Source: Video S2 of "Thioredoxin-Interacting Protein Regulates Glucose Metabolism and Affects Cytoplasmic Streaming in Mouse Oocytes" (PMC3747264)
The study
The authors inject double-stranded RNA against Txnip (thioredoxin-interacting protein) into immature, germinal vesicle (GV) stage oocytes of ICR mice, taken from preovulatory follicles and stripped of cumulus cells. They then test what Txnip does during meiotic maturation in culture.

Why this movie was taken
It shows the Txnip RNAi group; companion movies show control oocytes (Video S1) and oocytes in high-lactate medium (Video S3). After injection, oocytes were held for 8 h in medium with IBMX, which blocks GV breakdown, so that the target mRNA could be degraded. They were then cultured in M16 medium without IBMX at 37 °C in 5% CO2. A single field of several oocytes is seen in greyscale, apparently by transmitted light, with no fluorescent marker. Images were taken every 5 min for 16 h with a JuLI microscope inside the incubator. The file has about 192 distinct frames, some repeated. No clock or scale bar is visible in the frames supplied.

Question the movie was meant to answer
How do the appearance of the oocytes, the movement of their cytoplasm and their meiotic progress compare with controls over the culture period?

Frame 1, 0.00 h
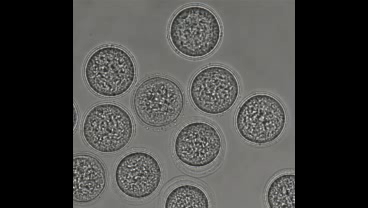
These are fully grown mouse oocytes, each enclosed by a transparent glycoprotein coat, the zona pellucida, and stripped of the cumulus cells that normally help feed it. High cAMP holds such an oocyte in prophase I, and IBMX maintains that block by inhibiting cAMP breakdown. Once IBMX is removed, cAMP falls and CDK1 becomes active. In normal oocytes the germinal vesicle then breaks down, usually within a few hours, a spindle forms and actin helps move it to the cortex, and a first polar body is extruded before arrest at metaphase II. In other cells Txnip restrains glucose uptake and inhibits thioredoxin (PMC10852281), so its loss could disturb metabolism, redox balance and cytoplasmic organisation.

At the start, the oocytes are round and undivided, with no recognisable polar body, as expected before meiosis I is completed. Coarse granules fill the cytoplasm of every one and no nucleus can be identified. Most oocytes in the companion control start with much smoother cytoplasm, and several show a nucleus or nucleolus. Organelles or inclusions have therefore probably aggregated here during the IBMX hold and may hide the nuclei, although focus can exaggerate granularity; prophase arrest is inferred from the protocol. The perivitelline space ranges from almost absent to wide. One central oocyte is paler, fills its zona and has coarse granules gathered inside a smoother rim; it may be swollen or damaged, perhaps by injection. One frame cannot reveal cytoplasmic movement.

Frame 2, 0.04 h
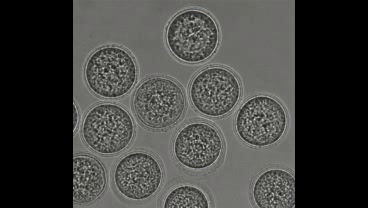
The oocytes make no visible meiotic progress over these few minutes: all remain round and undivided, with no polar body. That fits the biology, because after IBMX washout cAMP must fall and CDK1 must become active before the germinal vesicle breaks down, and here the nuclei still cannot be identified.

Whole oocytes, most obviously the uppermost one and the one at the lower right edge, shift together with their zonae. Free cells probably settle or are carried by the medium this way, so the shift does not indicate cytoplasmic streaming. The granule pattern also differs in several cells, including the uppermost, but brighter cell edges across the field point to a focus change, so organelle transport cannot be separated from refocusing or rotation.

The central oocyte is still paler, but its granules now reach closer to its edge, so the smooth rim noted earlier was probably partly a focus effect and is weaker evidence of damage.

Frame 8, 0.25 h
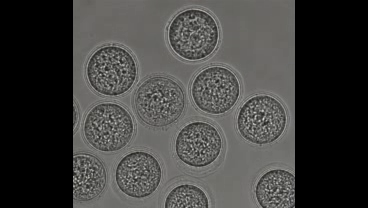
The oocytes remain in the early phase after IBMX washout: all are still round and undivided, none has a polar body, and no nucleus can be followed to judge germinal vesicle breakdown.

Their cytoplasm appears to be rearranging locally rather than streaming as a whole. Fine granules change pattern, yet the dark inclusions near the upper margin of the uppermost oocyte and in its left-hand neighbour keep roughly the same place within their cells, arguing against rapid rotation. In other mouse oocyte studies, actin and myosin motors jostle vesicles and organelles. Such motion could contribute here, but small focus changes could too.

The pale central oocyte shows the largest fluctuations: its granules briefly withdraw from the margin, then spread outward again, while its outline stays intact. This recurring rim could reflect focus or reversible organelle movement, and gives no evidence of progressive damage. Most cells shift together, so much of that displacement is probably field drift; the lower-right oocyte moves farther, independently of meiosis.

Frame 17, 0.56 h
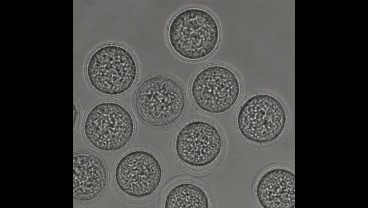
The oocytes are still in the early phase after IBMX release. All remain round, with no polar body, and no nucleus can be followed, so prophase exit cannot be judged.

The pale central oocyte's cytoplasm is more mobile than its neighbours'. Over about five minutes its granule pattern keeps a correlation of only about 0.45, and over half an hour about 0.2, against roughly 0.8–0.9 and 0.6–0.9 in the other oocytes. The right-hand oocyte keeps a dark central inclusion and the uppermost keeps one near its margin for most of the interval. A focus change shared by the whole field would not easily explain that contrast, although cells at different depths could respond differently. Actin-driven jostling or freer thermal motion in dilute, swollen cytoplasm are both possible; the intact outline argues against lysis.

A rounded contour appears briefly near this cell's margin and is then lost. It could be a vacuole or nucleus passing through focus, so its loss is not evidence of germinal vesicle breakdown. One oocyte differing from others given the same treatment cannot show an effect of Txnip loss.

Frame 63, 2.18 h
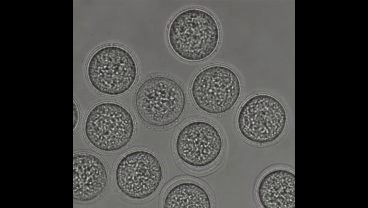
By now many normal mouse oocytes would have broken down their germinal vesicle and begun building a spindle, but neither can be confirmed in these cells; in the companion control, the nuclei visible at the start have faded by this time. All remain undivided with no polar body, which is expected because extrusion usually comes several hours later. The right-hand oocyte's dark central inclusion becomes less distinct after about 1.1 h. It could be a nucleolus dispersing at breakdown, but without a visible nuclear boundary, organelle movement or refocusing explains it equally well.

The contrast in cytoplasmic mobility persists and widens. The pale central oocyte keeps reshuffling its granules within an intact outline, with a five-minute pattern correlation near 0.55, whereas most of its neighbours are settling into nearly static cytoplasm. The upper-right one keeps a bright inclusion near its centre and its correlation rises to about 0.95, so even its fine granules largely hold their places. A stiff or crowded cytoplasm, or weak actin-driven stirring, would do this. The pale cell's motion remains unexplained, whether motor-driven or thermal, and cannot be attributed to Txnip loss.

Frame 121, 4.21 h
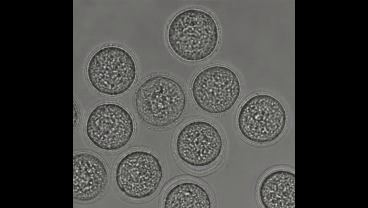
The oocytes remain in meiosis I, with no division or polar body, as would be expected at about 4 h even in untreated cells. Many normal oocytes would now be assembling a spindle around condensed bivalents, but neither structure can be resolved here, so the lack of division says nothing yet about Txnip loss.

The middle-left oocyte is shrinking within its zona. From about 2.5 h its diameter falls by up to 4%, widening its perivitelline space, while its surface stays smooth. The other fully visible oocytes change by about 1% or less over the same interval, so a shared focus change is an unlikely cause. It has probably begun to lose water, perhaps because ion transport or osmolyte balance is failing, although some widening accompanies maturation in other mouse oocytes.

The pale central oocyte keeps reshuffling its coarse granules inside a steady outline. They remain mostly interior without settling into a lasting arrangement, and no sustained rotation is evident. Its upper-right neighbour still holds a bright inclusion near its centre and is almost static, so the mobility contrast persists. In the right-hand oocyte, a compact inclusion becomes conspicuous near the centre at the end; such objects evidently come in and out of view, weakening nucleolar dispersal as the explanation for the earlier loss.

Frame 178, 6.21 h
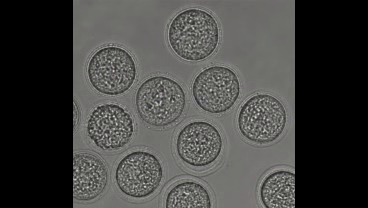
The middle-left oocyte is losing its smooth, taut surface after having already shrunk. Its margin begins to roughen at about 5.2 h, mainly on its lower and left sides, when it is about 5% narrower than at the start. The change then spreads around the cell, leaving a scalloped outline by 6.2 h, when it is about 5–7% narrower and its interior is more coarsely textured. Its neighbours keep smooth edges and nearly constant width, so a focus change is unlikely. A cell that loses water keeps its membrane area, so the excess membrane probably folds over the shrunken cytoplasm; uneven contraction of the actin cortex could also contribute. Energy or redox stress after Txnip loss could cause this, but so could injection injury. It is not polar body extrusion, which would form a single localised bud.

The pale central oocyte has become less mobile. From about 4.9 h, dark clumps on both sides of its interior largely keep their places, so its earlier reshuffling has given way to a more lasting arrangement. Organelle clustering or stiffer cytoplasm could explain this.

No oocyte has a recognisable polar body. That is still early for many normal mouse oocytes, and none in the companion control has one by this time either, so meiotic delay cannot be claimed.

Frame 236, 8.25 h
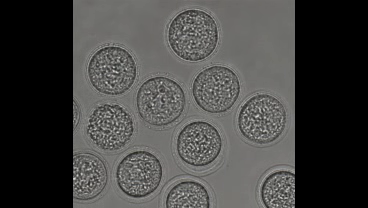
The middle-left oocyte's surface distortion has spread around the whole cell but has not led to collapse. Its margin stays scalloped for the full two hours, its contents remain inside, and its diameter bottoms out at about 6–8% below the starting value near 7 h. The persistence argues against brief blebbing and fits a shrunken cell carrying excess folded membrane, though a weakened cortex could also hold such a shape. Its coarse granules form a loose whorl by about 7 h that is less distinct by 8.25 h; whether this surrounds a spindle or nucleus cannot be told.

The pale central oocyte is at its quietest so far around 6–7 h. It keeps its dark clumps until about 7.6 h, then they loosen and rounded, dark-rimmed bodies stand out in its upper half. These could be vacuoles or swollen vesicles, though focus may contribute. The quieter arrangement noted earlier is therefore giving way.

The other oocytes keep largely smooth outlines, and none shows a polar body. By 8.25 h, three of ten well-visible oocytes in the companion control have begun or completed extrusion, so its absence here is still compatible with ordinary variation in timing.

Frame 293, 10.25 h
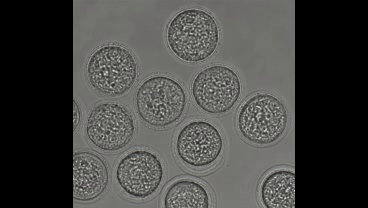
The middle-left oocyte is losing its scalloped surface as it swells again. From about 9 h the indentations become shallower, first along the lower side, with a notch lingering on the left; by 10.25 h the outline is nearly smooth and the fitted diameter has risen by about 3–4%. The distortion was therefore at least partly reversible. Water returning to the cell would unfold the excess membrane, either through restored volume control or through a leaking membrane as the cell dies. Its thinner margin and finer, paler cytoplasm do not decide between these, since thinning can follow from focus.

The upper-left oocyte now has a milder disturbance. From about 8.6 h its lower margin loses its even dark rim and becomes uneven and double-edged, without forming a separate bud. A local cortical change is possible; focus at the cell edge could contribute.

The pale central oocyte loses its rounded, dark-rimmed bodies by about 9.3 h and its granules become more mobile again inside an intact outline, so those bodies were mobile or transient.

No oocyte shows a polar body. In the companion control nine of ten well-visible oocytes have extruded one by now, so the injected oocytes are delayed or arrested relative to that group, although a polar body could lie out of focus in individual cells.

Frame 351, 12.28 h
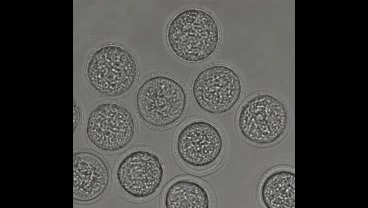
The middle-left oocyte stays almost static inside. Its last obvious notch has nearly gone by about 11.3 h, leaving a smooth outline only slightly wider than before. A dark inclusion below its centre, and much of the surrounding granule pattern, stay in place for the full two hours. Dying cytoplasm set into a gel would behave this way, but the uppermost, lower-left and lower-central oocytes, which have not gone through its scalloping, are just as still. Stillness is therefore shared by much of this group and is not by itself evidence of death.

The upper-right oocyte, nearly static until now, begins to rearrange its granules from about 11 h. Over half an hour its pattern correlation falls from about 0.8 to 0.5, while its outline stays intact. Renewed actin-driven stirring or loosening cytoplasm could explain this. The pale central oocyte is at its most mobile since the first hours, easing only near the end; a dark inclusion in its upper half is conspicuous at 11.6 h and gone by 11.9 h, through movement or focus.

In the right-hand oocyte, a bright, ring-like central inclusion comes in and out of view from about 10.8 h, with granules arranged in arcs around it at 12.3 h. A vacuole or nuclear structure is possible; its identity is unresolved.

No polar body is recognisable. All ten well-visible oocytes in the companion control have extruded one by this time, which strengthens the case for delay or arrest in this group, though one control group cannot exclude injection or culture differences as the cause.

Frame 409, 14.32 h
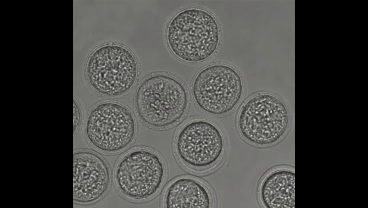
The lower-left oocyte, just below the smooth-edged middle-left one, is starting to lose its smooth surface. Its upper margin was already slightly uneven at 12.3 h. By about 14.0 h it is notched there, and the outline becomes lumpy around more of the cell, with a short fold-like line just inside its upper-right edge. The partly visible bottom oocyte also develops a curved line inside its upper-right margin from about 13.7 h, perhaps a membrane fold. This resembles the middle-left oocyte's earlier scalloping, so surface distortion probably arises in more than one cell, at different times. No separate rounded body forms, so this is not recognisable polar body extrusion.

The pale central oocyte is quietening. Its five-minute pattern correlation climbs from about 0.5–0.6 to 0.8 as its granules gather into clumps inside a clearer rim. The upper-right oocyte changes in the opposite direction and is now among the most mobile. Such opposite trends in one field cannot come from a shared focus drift alone, so each cell's cytoplasm is probably changing on its own schedule. The middle-left oocyte still keeps its dark inclusion and much of its granule pattern. The right-hand oocyte's ring-like inclusion is soon lost, weakening a stable nuclear structure as its identity.

At 14 h, with every well-visible control oocyte having extruded a polar body and none recognisable here, meiosis I is delayed or blocked in this group. The stage of the block cannot be seen.

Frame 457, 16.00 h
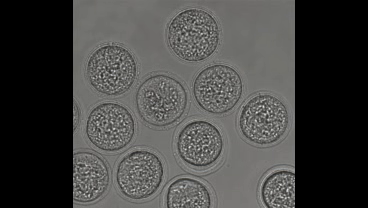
The lower-left oocyte is only partly regaining a smoother surface. Its upper and left margins even out from about 15 h, but a shallow, dark-edged notch remains at the top, its right margin is still uneven, and the short fold-like line just inside it persists, though fainter. The bottom oocyte's inner curved line also becomes less distinct, while granules stay sparse in its upper part. Smoothing could reflect restored cortical tension or water entry; neither is shown.

The middle-left oocyte, back to its starting width, begins to change its granule pattern. After hours of near-stillness, its half-hour correlation falls from about 0.9 to 0.66, with a transient ring-like inclusion near 15.7 h. This weakens any reading of a permanently gelled, dead cytoplasm, although thermal motion or refocusing could contribute. The pale central oocyte does the reverse: its clumps now largely hold their places, and its five-minute correlation reaches 0.9, the highest of the movie. Its coarse aggregates have probably become too large or too enmeshed to jostle freely, or the forces moving them have weakened.

At 16 h none of the visible injected oocytes has a recognisable polar body, whereas all ten well-visible control oocytes extruded one. Failure to complete meiosis I is therefore likely. Its stage is unresolved, and control and injected groups may differ in more than Txnip, so the cause is supported but not shown.

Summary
These mouse oocytes had stored the material to complete meiosis I. IBMX washout should let cAMP fall and CDK1 act, leading to germinal vesicle breakdown, spindle migration to the cortex and polar body extrusion. None of those internal steps could be resolved, and no visible oocyte produced a recognisable polar body by 16.0 h. In the companion control, all ten well-visible oocytes extruded one, the first by about 7.7 h and nine by 10.25 h.

The injected oocytes were coarsely granular from the start. The middle-left one shrank from about 2.5 h, was scalloped from 5.2 h, reached 6–8% below its starting diameter near 7 h, then smoothed by about 11.3 h and regained its width by 16.0 h. The upper-left oocyte's lower margin became uneven from about 8.6 h, and the lower-left oocyte was lumpy by 14 h and only partly smoothed. The pale central oocyte reshuffled its granules, quietened around 5–8 h, was mobile again until about 12 h, then clumped and became nearly still. The upper-right oocyte was almost static until about 11 h and then became mobile. Whole-cell lysis was not seen.

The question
The movie and its control answer much of this. For appearance, most control oocytes had smoother cytoplasm and several showed nuclei at the start; here every oocyte was coarse and no nucleus was visible (0.00 h), though focus may exaggerate this. For movement, granules rearranged locally without sustained streaming, and most oocytes were nearly still over five minutes after the first hours. Whether they streamed less than controls stays open: pattern persistence overlapped between the groups once both were compared at a similar granule scale, and five-minute sampling misses fast flow. For meiotic progress, the contrast is clear: all well-visible controls formed polar bodies and no visible injected oocyte did (0.00 to 16.00 h), although one could lie out of focus. Germinal vesicle breakdown is undetermined here. The high-lactate group also became coarsely granular without clear polar bodies, which is compatible with a metabolic cause but does not prove it. Txnip loss cannot be separated from injection or culture damage in one field.

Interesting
1. The middle-left oocyte shrank before its surface scalloped, and the surface smoothed as its width returned. That order favours reversible water loss with excess membrane folding over the cortex, rather than cortical failure first; a temporary failure of actomyosin tension could still contribute. I am confident of the order and reversal, less of the exact volume. Confocal volume measurement, osmotic challenge, actin and myosin imaging and a membrane-impermeant dye would test it.

2. The two clear distortions began about eight hours apart, so the trigger is probably internal to each cell, such as an energy or redox crisis, or an abortive cortical response near anaphase. This is speculative with two clear cases and one mild one. ATP and redox sensors, with chromosome and spindle imaging, would test it.

3. Granule mobility changed in opposite directions in neighbouring oocytes late in the movie: the central one clumped and stilled while the upper-right one loosened. A shared focus drift would not do this alone. Organelle clustering, cytoplasmic stiffness and actin-driven stirring could each be changing cell by cell. The central cell was abnormal from the start, so its specificity is doubtful. Mitochondrial and vesicle dyes, faster imaging, actin inhibitors and control-RNA oocytes would help.

